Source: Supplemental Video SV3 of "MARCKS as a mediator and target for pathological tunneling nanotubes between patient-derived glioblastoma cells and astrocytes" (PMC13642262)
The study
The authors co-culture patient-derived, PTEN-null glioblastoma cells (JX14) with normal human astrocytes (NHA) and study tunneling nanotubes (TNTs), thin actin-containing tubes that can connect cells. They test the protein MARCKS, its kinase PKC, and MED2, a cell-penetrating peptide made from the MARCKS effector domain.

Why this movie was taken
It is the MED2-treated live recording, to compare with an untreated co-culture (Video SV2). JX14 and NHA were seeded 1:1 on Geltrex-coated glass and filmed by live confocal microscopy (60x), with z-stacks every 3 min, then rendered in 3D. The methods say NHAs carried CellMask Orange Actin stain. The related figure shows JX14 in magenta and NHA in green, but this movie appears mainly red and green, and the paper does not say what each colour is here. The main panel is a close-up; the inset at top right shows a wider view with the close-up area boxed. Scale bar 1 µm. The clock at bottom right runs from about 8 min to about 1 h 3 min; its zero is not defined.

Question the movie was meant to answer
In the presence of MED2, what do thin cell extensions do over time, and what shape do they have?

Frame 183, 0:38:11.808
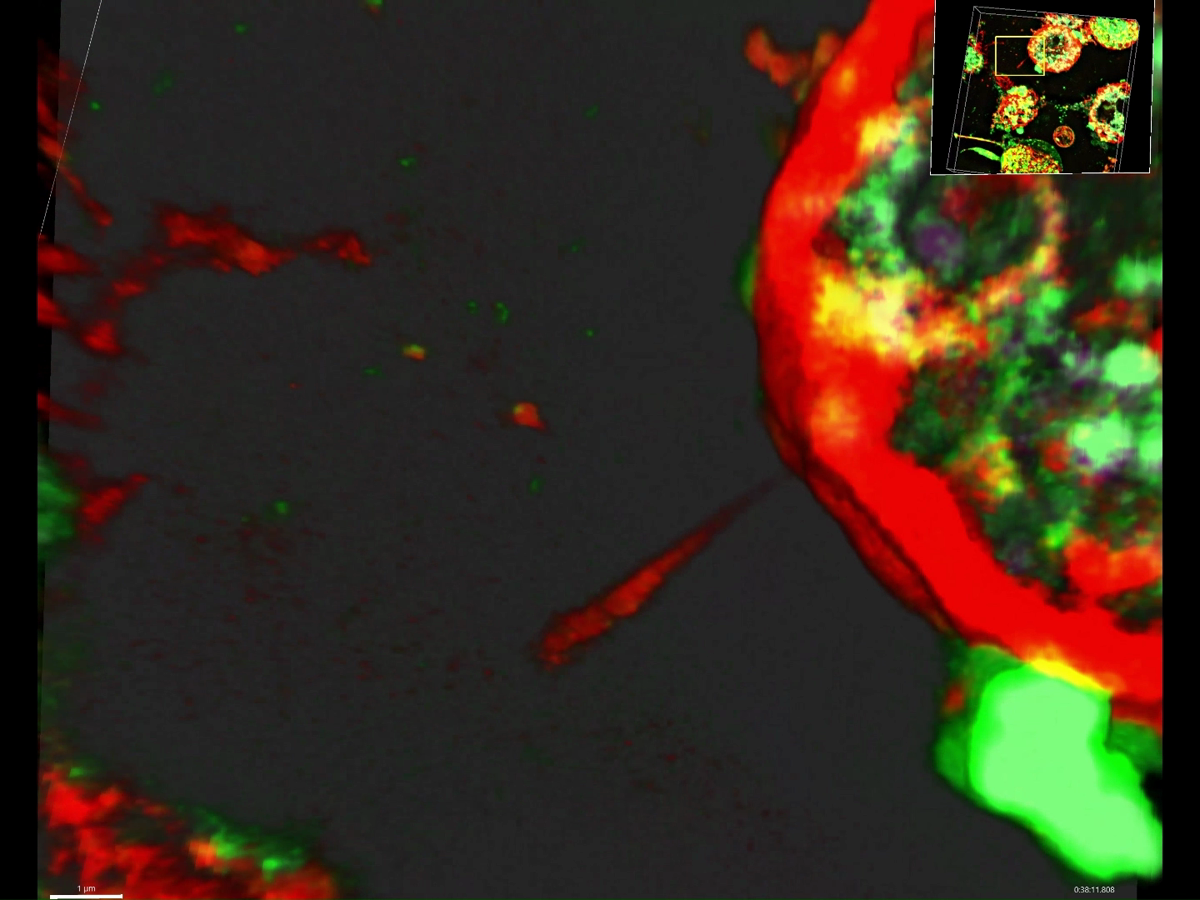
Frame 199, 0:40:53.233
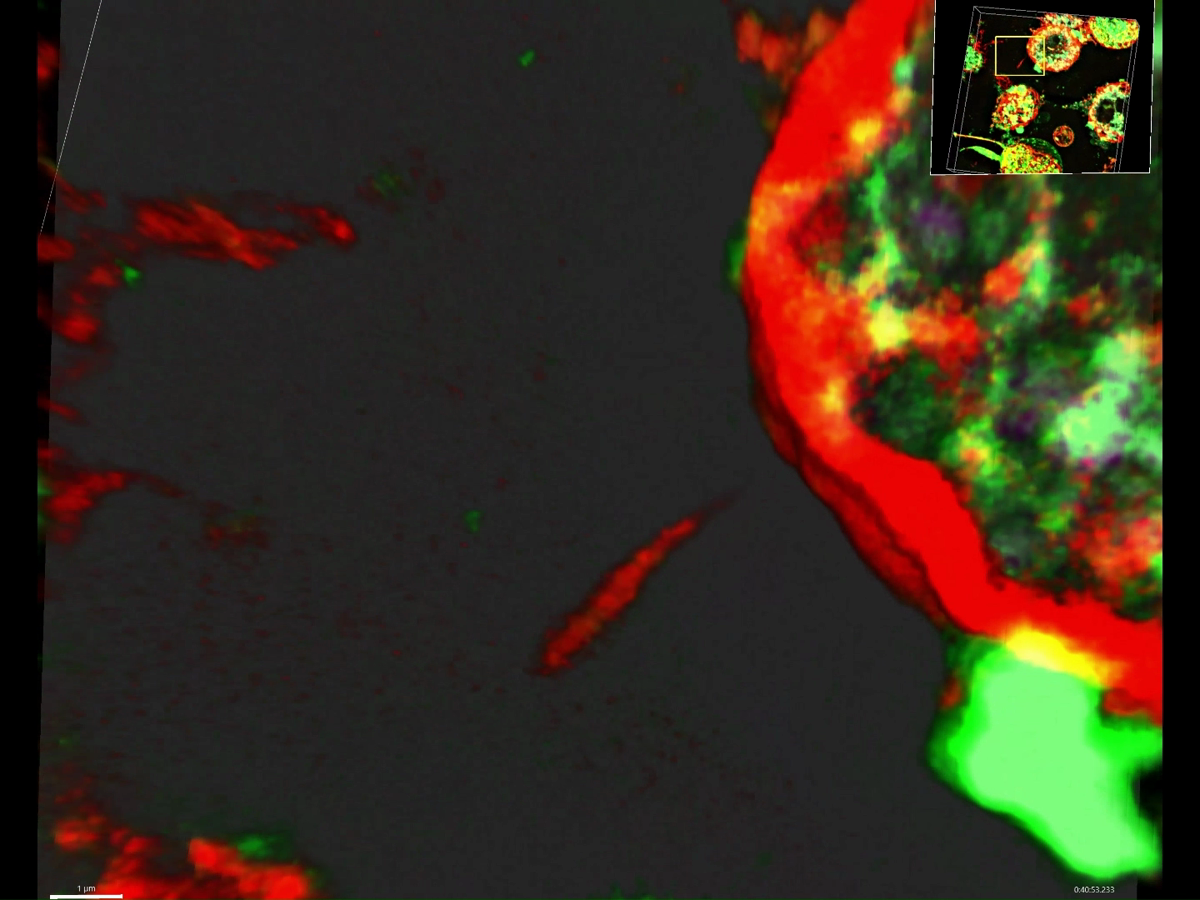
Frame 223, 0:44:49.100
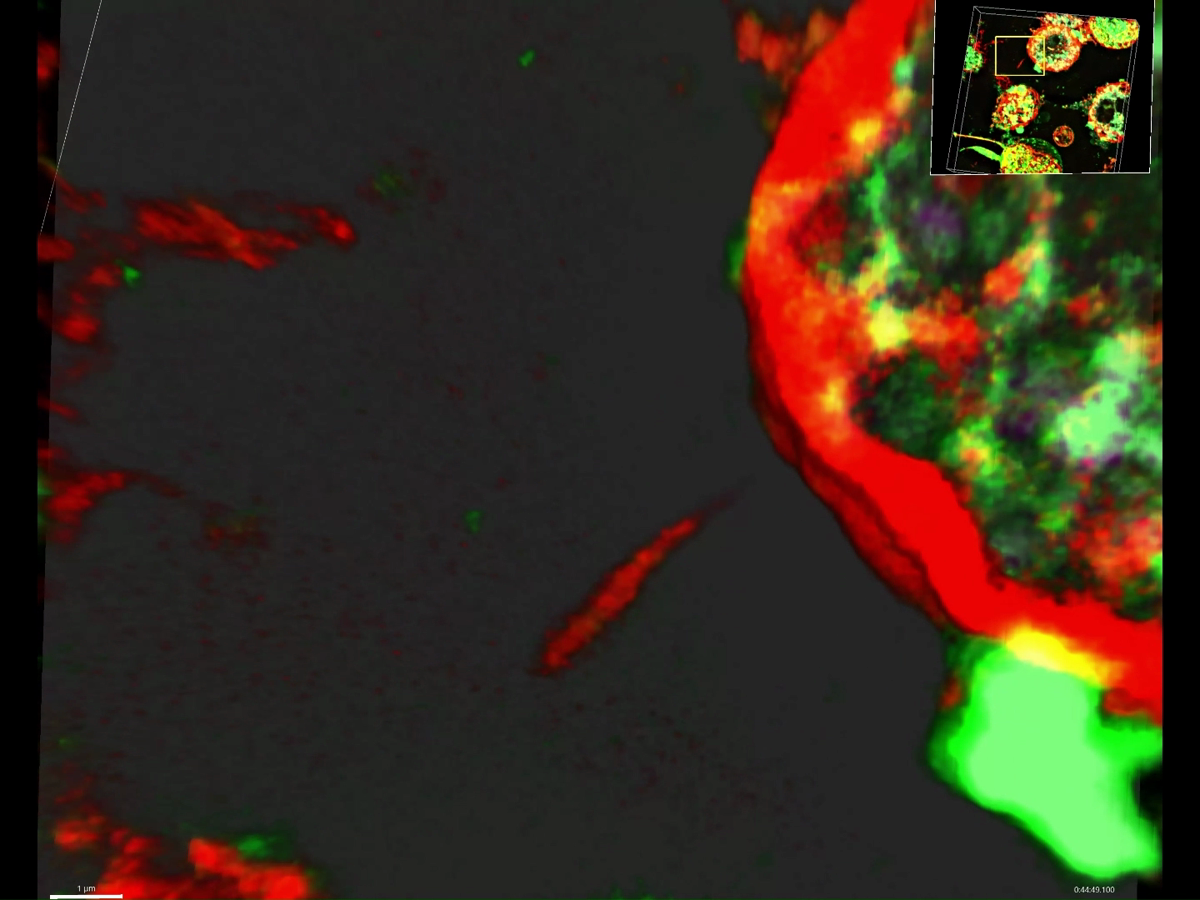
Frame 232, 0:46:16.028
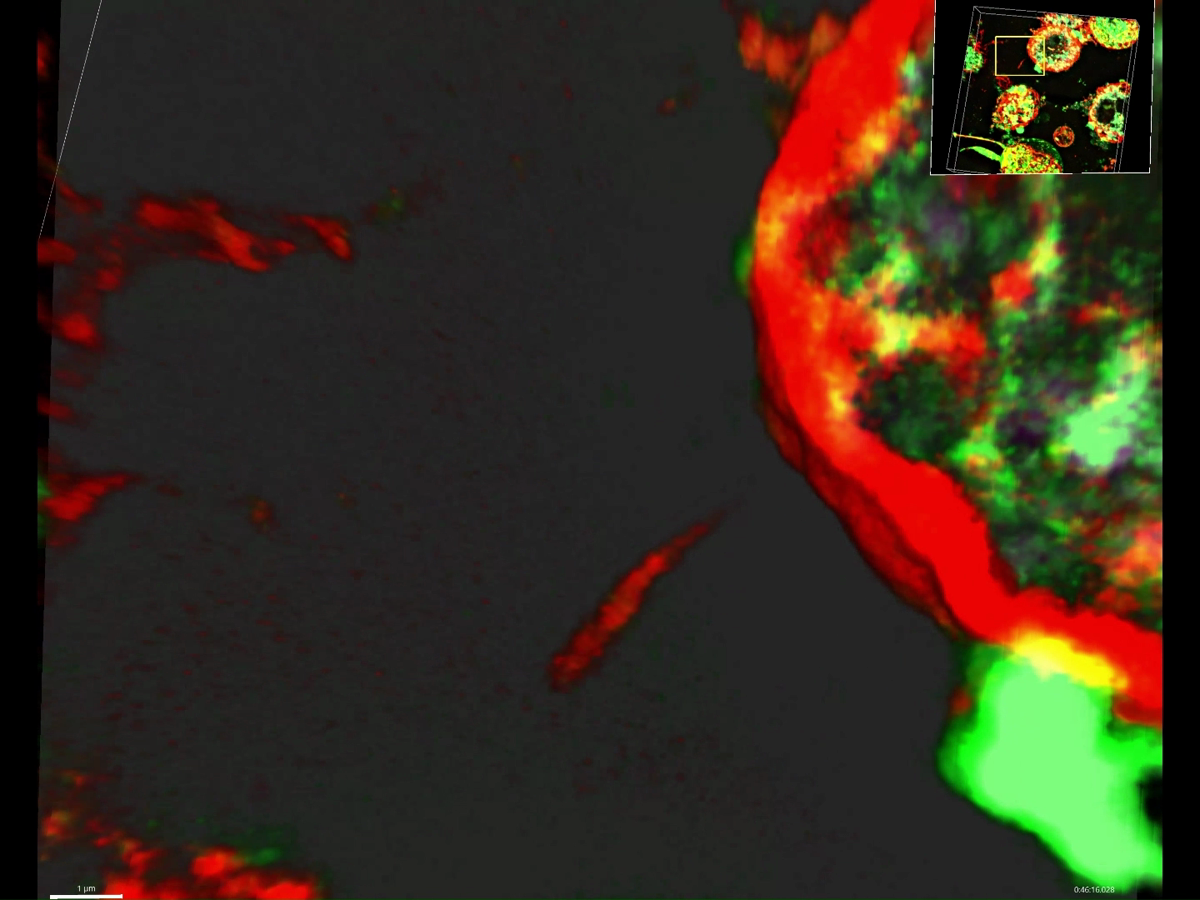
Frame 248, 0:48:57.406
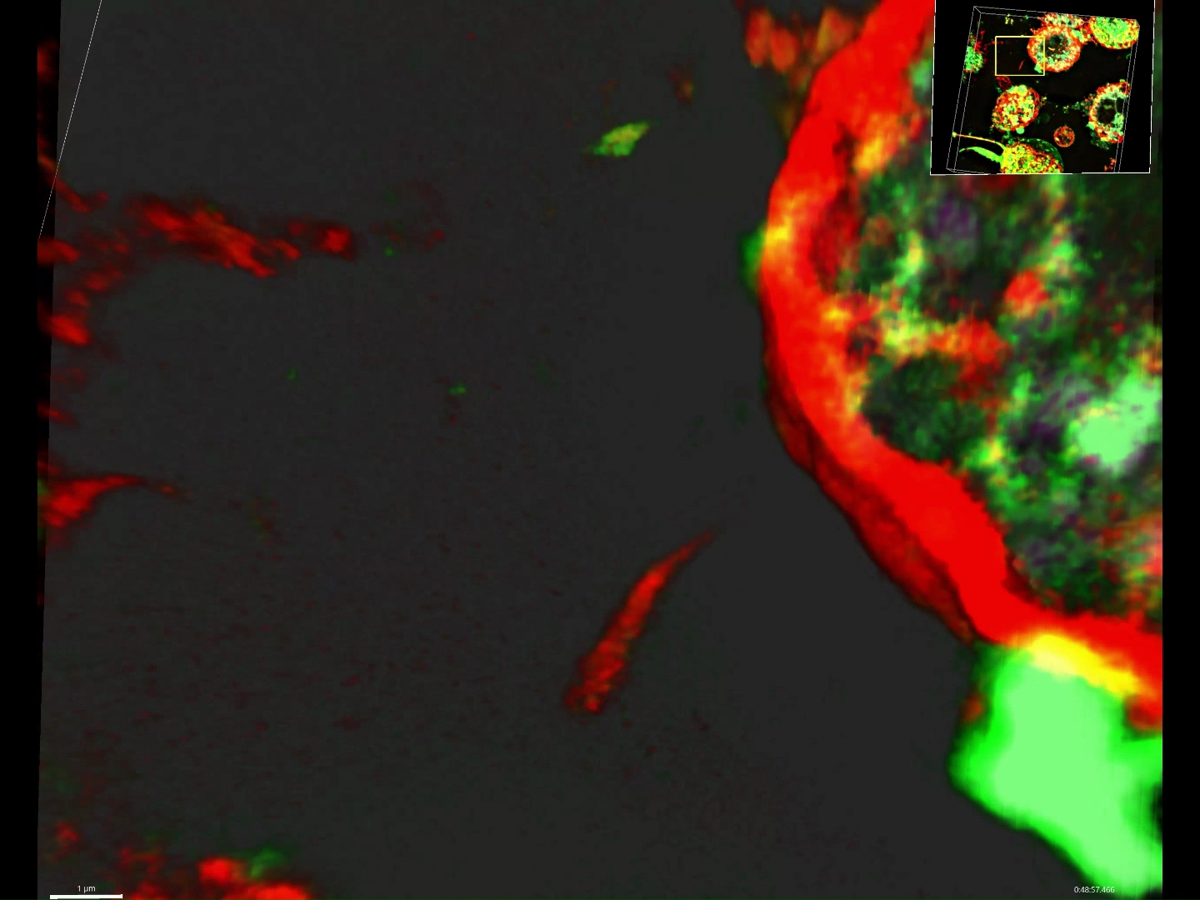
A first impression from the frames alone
Process appears to part at its thin neck and leave a receding remnant. Seen: the neck fades by about 41 min, the gap to the cortex holds near 1.4 µm and then widens stepwise to about 2.6 µm, while the bright shaft stays 2.5-3 µm long. The near end moves away from an almost still cortex. Retraction fibres are known to break elsewhere. Inference: the process failed at its thinnest point rather than retracting into the cell, which would deposit actin-containing membrane in the gap. Imaged depth changes throughout and no earlier depth returns after 41 min, so an oblique or undetectable neck remains possible.

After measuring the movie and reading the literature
Thin cell process seems to break at neck
In one peptide-treated glioblastoma-astrocyte recording, one thin process loses its visible neck and a 3 µm piece moves away from the cell, as the authors already say, but the imaged depth was drifting at the same time, so an intact hidden neck cannot be excluded.

The tests that would settle this, raw planes below the rendered stack and bleaching of the shaft, cannot be run from this movie. What follows concerns one process of one cell.

A thin red process runs from a large cell in the MED2-treated recording; its thick outer shaft joins the cell by a faint neck. The first reader proposed that the neck broke and left a receding piece.

The observation holds. The movie is about 14 z-stacks held on screen, so its 'steps' are the 3 min interval. Neck signal is present in 8 of 8 stacks before frame 199 (40:53) and absent in 6 of 6 after; it falls from 11.2 to 2.2 grey levels. The gap then grows from 1.34 to 2.58 µm, while the shaft stays about 3 µm long. The shaft swings from about 20° to 65°, starting before the neck is lost.

Whether it parted is another matter, because the imaged depth changed. The large cell's section grows hollower, from .08 at frame 52 to .62 at the end, and a cell in the inset does likewise. In the first five stacks, where depth dipped and returned, the gap shrank and reopened with it (r=0.98, n=5), and the neck brightened. A second process is conspicuous only in those two deeper stacks. It may be the paper's 'white box' TNT, in which case its timing deserves the same caution; that match is inference.

Later evidence points the other way. From frame 100 on, the gap's growth speeds up while the depth change slows: with time removed, gap and depth are negatively related (r=-0.82), and with depth removed gap still follows time (r=0.92). Over all 14 stacks neither relation is clear. Two of two neighbouring processes shift by 14 and 7 px after frame 199, against 71 px for the shaft. Depth drift therefore hides or reveals the neck early on but does not by itself explain the late recession. A moving process with a neck out of view would also fit. I put true parting at about 45% and a hidden or undetected neck at about 45%. Cause, including any effect of MED2, is untested: the vehicle movie has four stacks in another view.

The finding is already in the source paper, whose text says a tethered TNT 'was pinched off' and whose Fig. 3H legend cites this video. The nearest other paper opened describes cleavage at filopodial tips. What remains new is the measurement and the caution that the pinch-off coincides with depth drift.

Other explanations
1) True parting at the thin neck (paper, first reader), about 45%. For: abrupt neck loss, roughly constant shaft length, accelerating recession not tracking depth late, neighbours still. Against: the early gap tracked depth reversibly; no earlier depth is seen after 41 min; turning began before neck loss; faint neck even before loss.
2) Neck intact but outside the imaged depth, about 35%. Evidence as above.
3) Neck intact but below display limit, about 10%. For: only 6-11 grey levels from frame 100 to 198. Against: no later signal.
4) Retraction into the cell: disfavoured; the near end moves away from the cell.
5) Bleaching or rescaling: disfavoured for the shaft (p95 149 to 142); cell red p99 falls only 251 to 238. Dimming could still help to hide the faint neck.
6) Cell or stage drift: cell edge about 0.2 µm, neighbours 0.1-0.2 µm, against about 1 µm for the shaft.

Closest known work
PMC13642262 (source; passages opened): same movie and same claim. Left as new: only the measurements and the depth caution.
PMC7693753 (opened at passages), nearest other paper: live actin imaging of trabecular meshwork cells; filopodial tips are cleaved and the filopodium retracts to the cell. Same: an actin-containing piece parts from a process. Differs: break at the tip, other cells and drug.
PMC9817827 (review, opened at passages): when retraction fibres break, migrasomes come away from the cell. Differs: vesicles on fibres of migrating cells.
PMC6750930 (abstract only): macrophages leave about 30 nm membrane particles during filopodial movement.
PMC10585809 (abstract only): filopodial tip vesicles shed by macrophages.
PMC11035862 (opened at passages): TNT live imaging; the passages returned did not describe breakage.

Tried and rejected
Depth as sole cause: tested and not supported late (partial r=-0.82 from frame 100 on; mid-movie gaps over-predicted). Depth as irrelevant: not supported early. Gap-depth rank correlation of 1.0 over the last six stacks not counted, since both rise with time; partial r there is 0.28, n=6, p=0.60. Bleaching of the shaft. Cell-edge drift. Residual neck trail. The left upper process sometimes merges with its base in segmentation (frames 224, 248), so only its 199 and 273-322 positions were used. Fig. 3 image not available.

